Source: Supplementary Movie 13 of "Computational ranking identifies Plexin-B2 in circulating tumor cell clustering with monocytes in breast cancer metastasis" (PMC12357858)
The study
The authors test whether PLXNB2, a single-pass transmembrane protein, affects how breast tumour cells associate with one another and with immune cells, using knockout, knockdown and re-expression of full-length or mutant protein.

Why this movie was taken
It is one condition of a set comparing control cells, PLXNB2 knockout cells, and knockout cells given full-length or mutant PLXNB2. Here, human MDA-MB-231 PLXNB2-knockout cells express dVTDL, a mutant lacking the intracellular PDZ-binding (VTDL) site. In this assay, 20,000 cells, dispersed to single cells, are plated per well in 96-well plates coated with PolyHema and imaged in an IncuCyte live-cell imager. Green is tumour-cell fluorescence, probably the Luc2-eGFP label; the paper does not state the label for this movie. Single panel, field 1.70 x 1.27 mm, scale bar 300 µm. Ten frames; no clock is printed and the frame interval is not given (assays were monitored for up to 24 h).

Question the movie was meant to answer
Do knockout cells carrying this mutant form clusters in suspension, and if so, how large and how many over time?

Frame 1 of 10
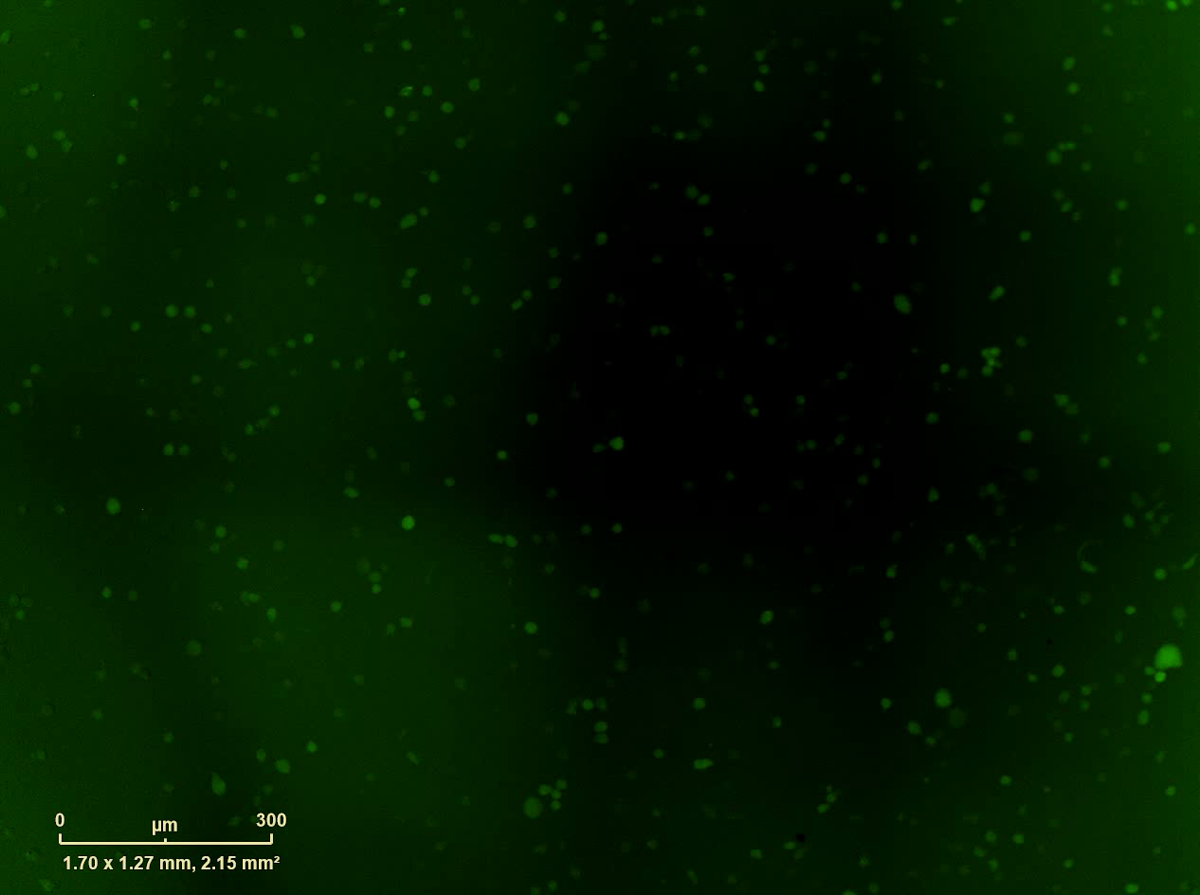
These MDA-MB-231 breast cancer cells have lost the substrate they would normally spread on. PolyHema blocks matrix adsorption and integrin anchorage to the plastic, so the cells stay rounded, and any cohesive assembly must rest on what the cells present to one another. This mesenchymal line is known to have minimal E-cadherin and to form loose spheroids (PMC13116449); elsewhere, hyaluronan held on the cell surface has been found to join such cells without adherens junctions (PMC12881594). So other surface proteins and cell-borne matrix both have to be considered. Plexin-B2 is a semaphorin receptor. In other work, plexin GAP domains act on Ras-family GTPases such as Rap, while B-family plexins bind PDZ-RhoGEF and LARG, which activate RhoA (PMC4138210); the C-terminal VTDL motif is the docking site. The dVTDL mutant should keep the extracellular and GAP regions but lose that PDZ link. In human embryonic stem cells the same deletion largely rescued the knockout defects (PMC8517024), so the assay asks whether this holds for tumour-cell clustering.

At the start the population is mostly dispersed: several hundred round cells, about 15 µm across, lie scattered as singles, with some doublets and groups of three to five. These small groups could be incomplete dissociation, early contacts or chance neighbours after settling. A few bodies of 25–40 µm are probably unusually large cells or compact clumps. Label intensity varies between cells, through expression or focal height, so dim cells are not necessarily dying.

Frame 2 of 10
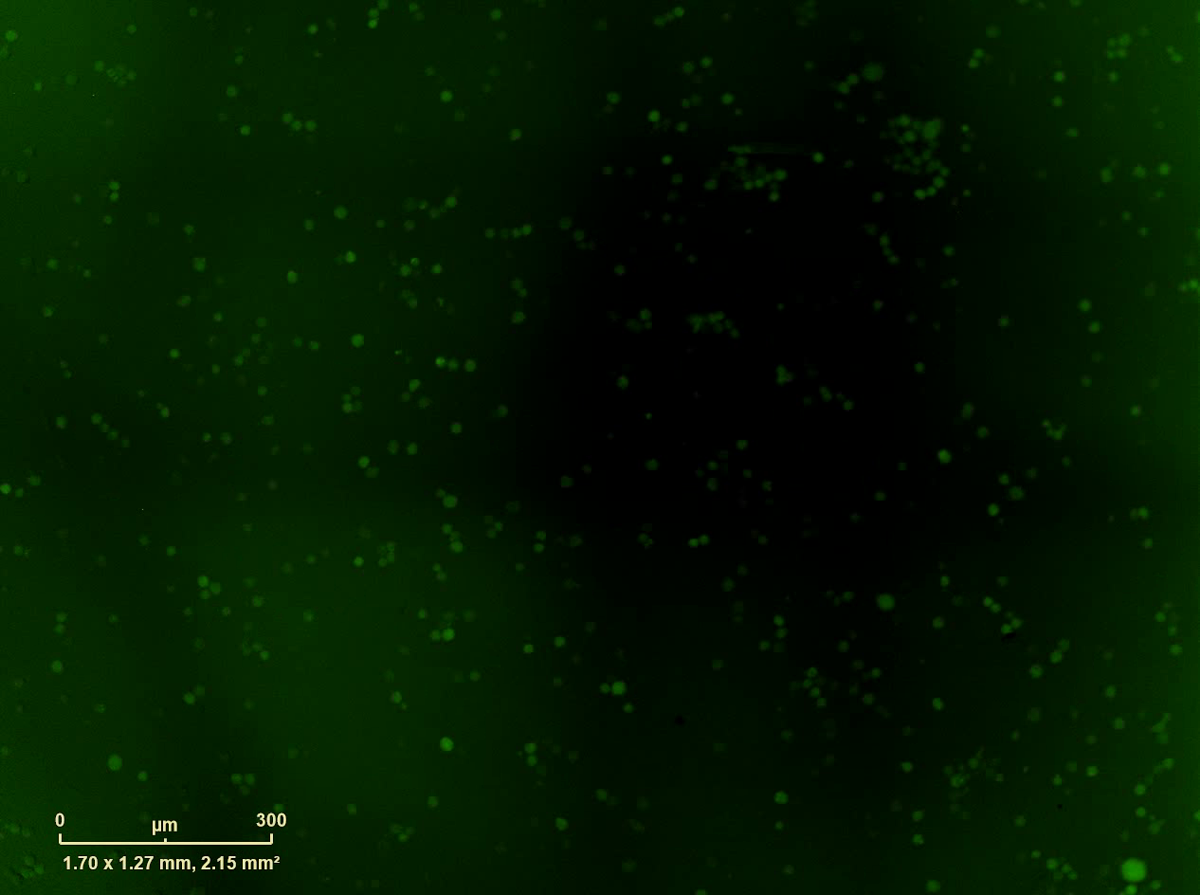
The knockout cells carrying dVTDL have begun to gather, but mostly as loose associations. Roughly three-quarters of the cells had no close neighbour at the start; now it is just over half. The largest group holds roughly twenty cells across about 75 by 120 µm. Near it are a patch of about ten cells, lying beside a faint fibre-like strand, and a short row of six to eight. Individual round cells and gaps remain visible inside these groups, so the cells have come together without compacting. Most of the population is still single or in pairs.

The viewed area has moved by about 235 µm along the well, as specks on its floor show, so the largest group lies where the first frame did not reach and may have formed earlier. Even after allowing for that, cells match between frames no better than chance, which fits unanchored cells being carried by fluid movement and settling rather than crawling. Such transport probably brings cells together, and surface adhesion then decides which contacts last. Pooling alone could also produce these patches, so their persistence is the test. If they hold, the VTDL link is not needed for first contact, though contractile tightening through PDZ-RhoGEF/LARG and RhoA might still be impaired; that remains a guess, and cells with no PLXNB2 at all would have to be shown to behave differently.

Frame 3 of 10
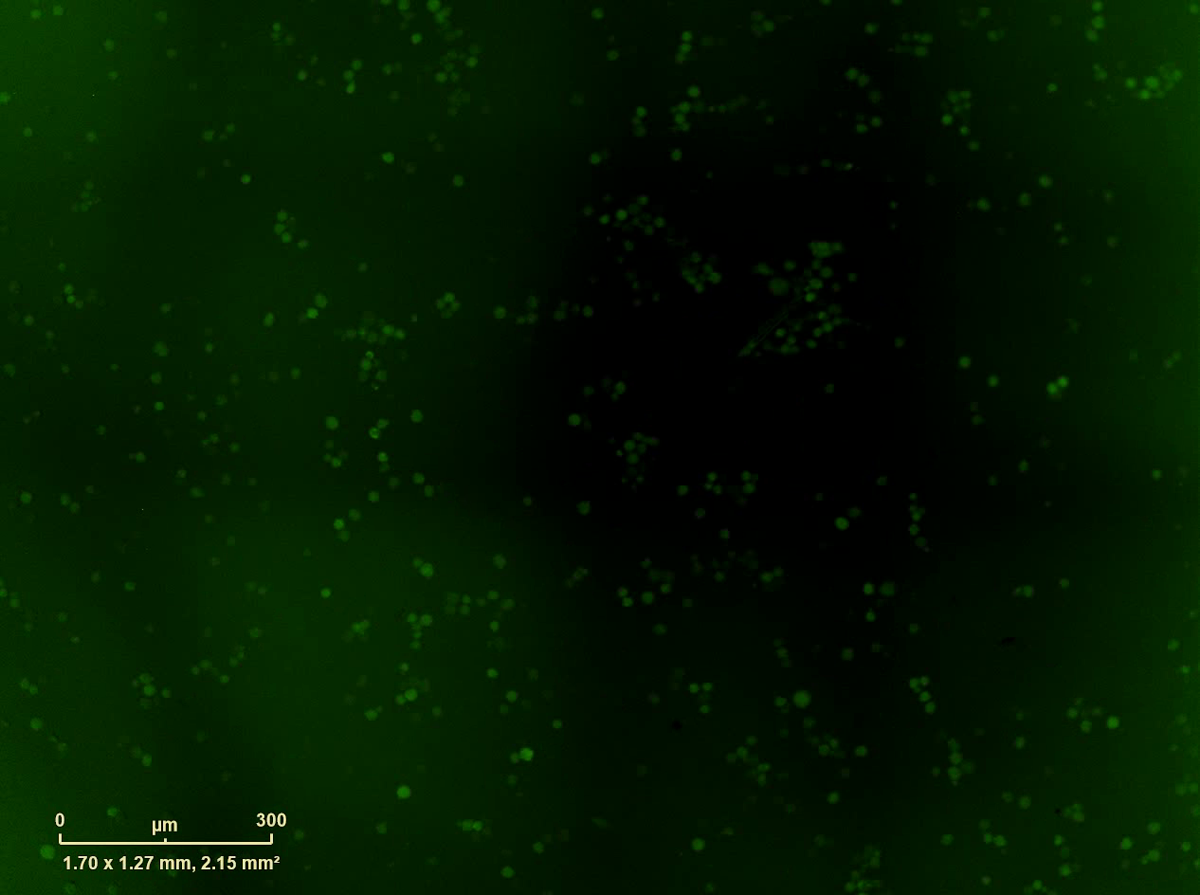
Aggregation of the dVTDL-expressing knockout cells is now spreading through the population. Many cells that were single or paired sit in loose groups of about four to twelve across the field, and fewer isolated cells lie between them. This fits growth by repeated encounters, with small groups capturing singles and probably joining one another, though cells cannot be followed well enough to show mergers.

The largest assembly holds about thirty cells across roughly 150 µm, yet it is open, with round cells and wide gaps. It may combine the earlier twenty- and ten-cell patches. A faint fibre-like strand runs through it, and a similar one lay beside the ten-cell patch before, so this group may be partly held by a foreign scaffold or extracellular material rather than by cell adhesion alone.

The many smaller groups without a visible strand are better evidence that cells can associate without the VTDL motif. Compaction, which needs broader contacts and probably actomyosin tension, has not followed.

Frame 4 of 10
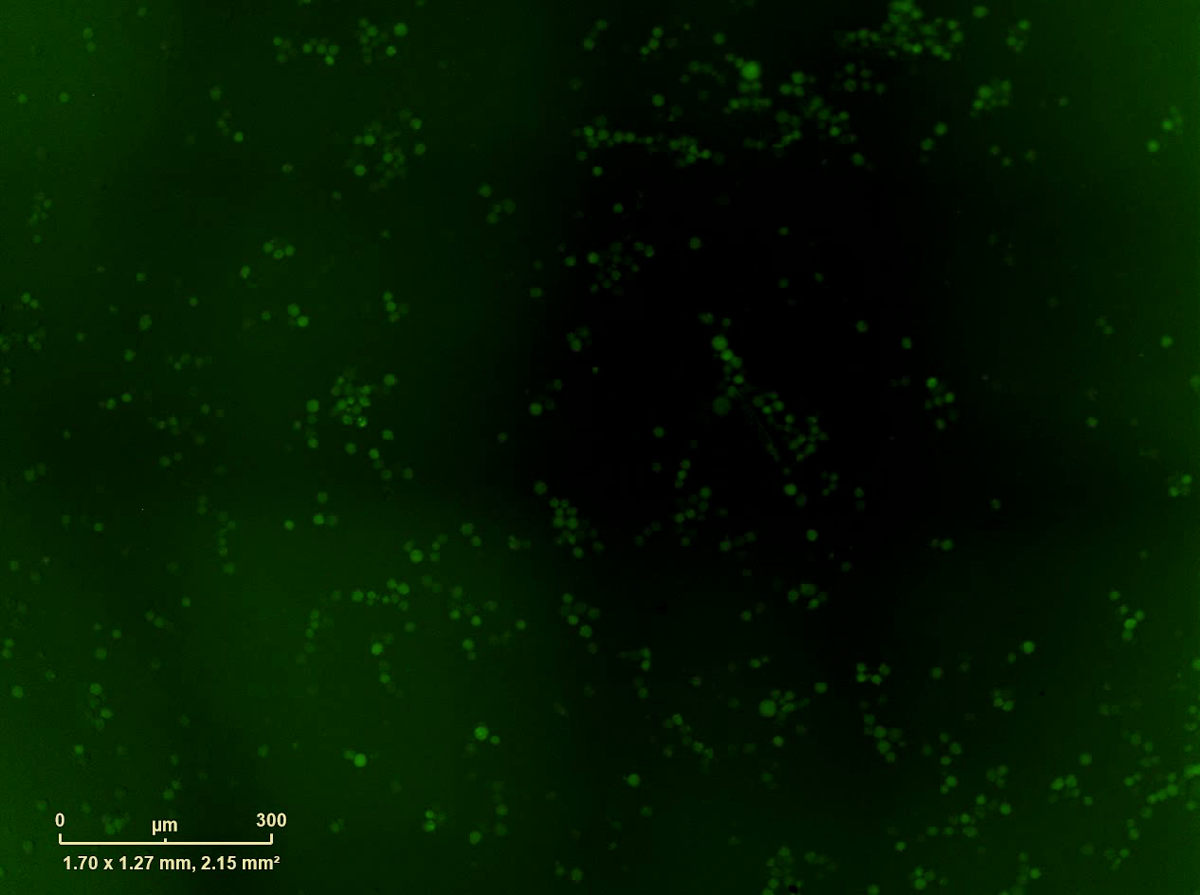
The dVTDL-expressing knockout cells keep gathering, and at least one assembly now proves durable. The strand-bearing group has turned by roughly a quarter turn and drifted, while its large dim cell and the looser cells across the strand keep roughly the same relative positions. Unlinked neighbours would probably have scattered, so at least some of these cells are physically joined, to each other or to the strand; the strand may still do much of the holding.

Away from it, other groups have grown to about 15–30 cells, including a crowded patch at the field edge and a chain of cells lined up end to end. Drift could have carried some of these in from outside the field, so local growth is uncertain. The chains and open patches suggest that cells stick where they meet and rearrange little afterwards. Cells stay round with gaps between them and many singles remain, so contact formation is still outpacing compaction; whether losing VTDL causes this needs the matched controls.

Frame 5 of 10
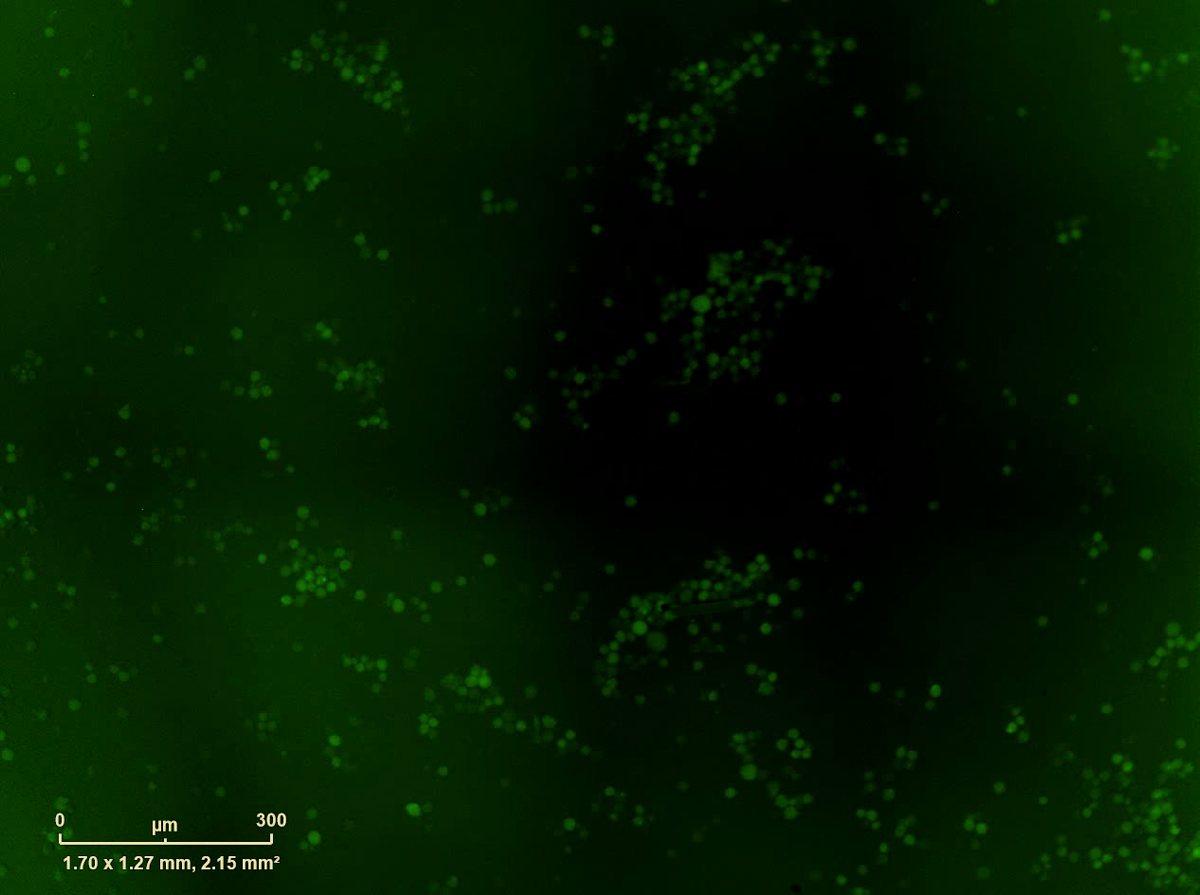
The dVTDL-expressing knockout cells have moved from small groups towards a few large assemblies, probably because groups now meet and join as well as capturing singles. The strand-bearing assembly has turned again and still carries its large dim cell, but now holds roughly fifty cells across about 250 µm, many of them lined up along the strand. A second sheet of similar size has formed around a large bright cell, possibly from the group that held such a cell near the field edge before. Both would have travelled about 260–300 µm in the same direction; the viewed area stayed still over this interval, so a fluid current really is sweeping whole groups along the well. Another long group and an edge crowd also reach several tens of cells, while the space between them has emptied.

The strand assembly is the clearest case of cells staying together during such a journey. A strand-free group of about twenty cells with a speckled cell in it may be another, because a similar group lay about 250 µm upstream before. That identity is only probable, as other cells here are speckled too, and the spacing within its core is unchanged, so it gives no clear evidence of tightening. The groups travel together, but whether VTDL matters for that cannot be judged without cells lacking PLXNB2. The largest assemblies remain open and branched, with round cells and gaps.

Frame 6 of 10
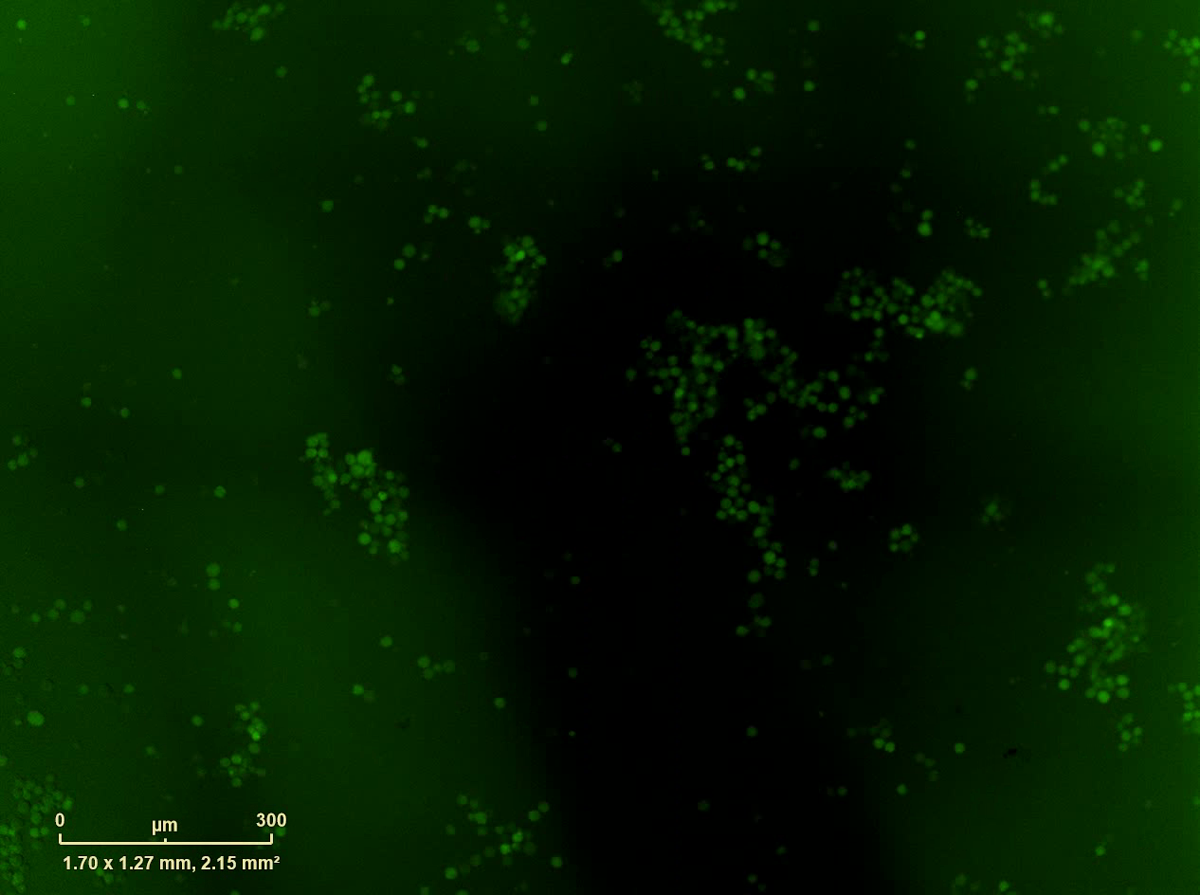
The dVTDL-expressing knockout cells in view now sit in several large assemblies, with wide cleared areas and fewer singles between them. The largest is an open network of roughly a hundred cells spanning about 350 by 450 µm, with a thin tail that is nearly separate; another of several tens lies beside it. Groups of about 20–40 cells recur elsewhere. Such irregular, branched outlines fit groups sticking where they collide, without much later rearrangement.

These are largely different cells from those seen before. The viewed area has moved by about 325 µm along the well, and the current was carrying groups in the direction that would take them out of view, so I cannot say which earlier groups joined or whether the network formed during this interval. The strand and its large dim cell can no longer be identified, most simply because they now lie outside the field; their absence does not mean the assembly broke up.

No strand is evident in the large groups now present, so a foreign fibre is not required for cells to gather on this scale. Pooling by the current could still account for part of the open network, and it says little about the VTDL link without knockout cells for comparison. A few smaller groups have crowded, overlapping cells, suggesting local tightening or stacking in depth, but most cells stay round and separately outlined, so the large assemblies have not compacted into spheroids.

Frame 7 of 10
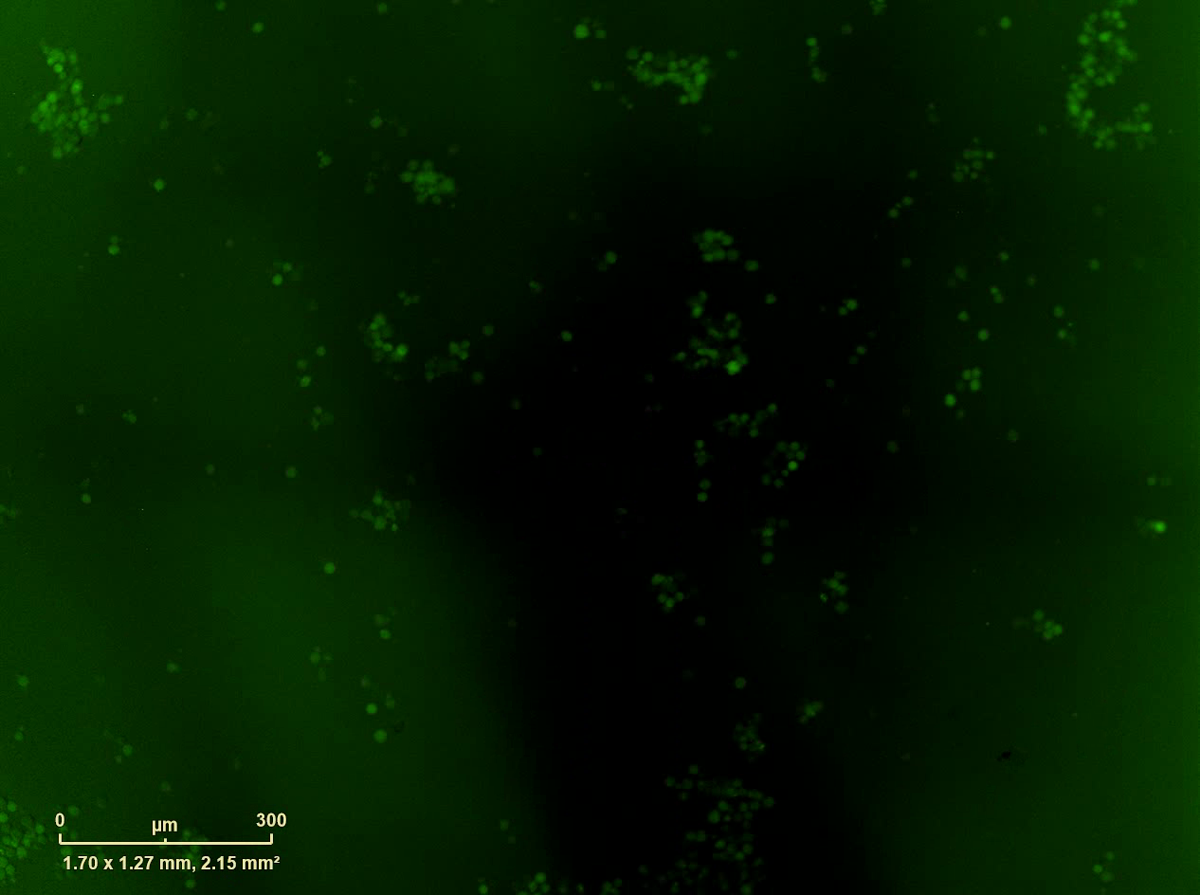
The dVTDL-expressing knockout cells remain clustered, but their largest assembly did not persist where it was. The open network of about a hundred cells is gone from its site, which now holds several groups of roughly 4–20 cells plus singles. The viewed area hardly moved over this interval, so the cells themselves were carried away or the network came apart. An open group of about 35 cells now lies several hundred micrometres away at the field edge and may be part of it. Roughly a third fewer cells are in view, so transport out of the field, or stacking of cells in depth, probably accounts for much of the change. An assembly this open could have been partly pooled cells with weak or few contacts at its thin links.

Elsewhere, assemblies of several tens of cells now lie near the field edges, including a strongly curved band about 200–250 µm long that keeps an open, irregular outline. A smaller group, about 75 µm across, has crowded, overlapping cells, which fits local tightening or stacking in depth. Clustering therefore continues in cells whose only added PLXNB2 lacks VTDL, but this interval gives no clear evidence of net growth or of large assemblies compacting.

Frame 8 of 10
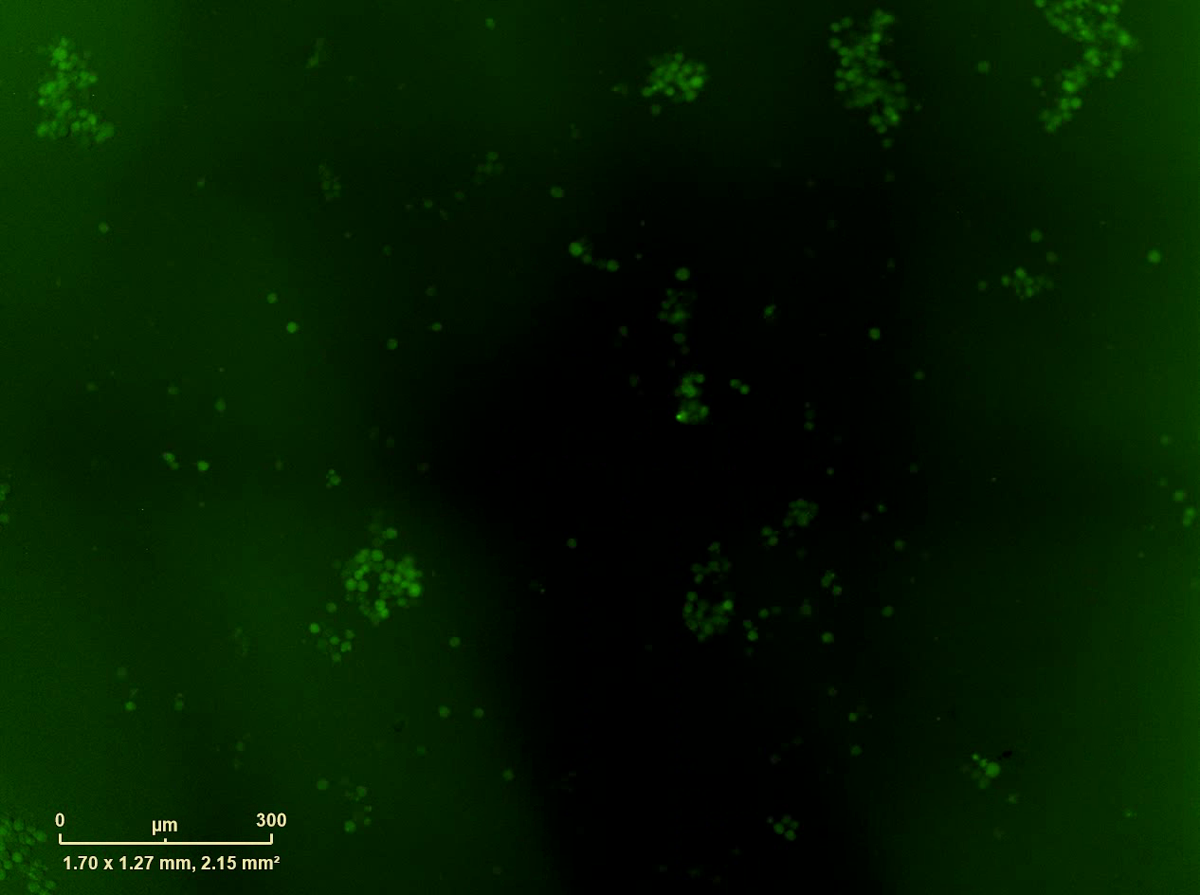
The dVTDL-expressing knockout cells are still concentrated in assemblies, and two of these probably lasted through the interval. A group of several tens of cells near one corner keeps its place and roughly triangular outline, about 110 by 155 µm, and a crowd at the edge below it also remains. The viewed area is steady. Because singles and small groups elsewhere have been reshuffled, this persistence favours real adhesion over passing pooling, although a quiet patch of fluid could also explain it.

Transport is still exchanging cells elsewhere. Two assemblies of about fifty cells now lie along the upper edge, where only the curved band lay before, so at least one has drifted in or gathered during the interval. Either could be the old band, bent or straightened, so I cannot tell how flexible its links are. The open group of about 35 cells at the opposite edge and a compact clump of about fifteen have left their places.

A group near the upper edge, previously elongated, is now rounder and about 95 µm across. If it is the same group, its cells have rearranged toward a more compact shape without VTDL, though turning or replacement by drift is equally possible. A ring-like cluster of about thirty to forty cells sits where a dim group of roughly a dozen lay nearby. Its footprint is about four times larger, so if it did not simply drift in, it must have joined another group rather than captured singles. Most large groups remain irregular, with distinct round cells, so they have not become spheroids.

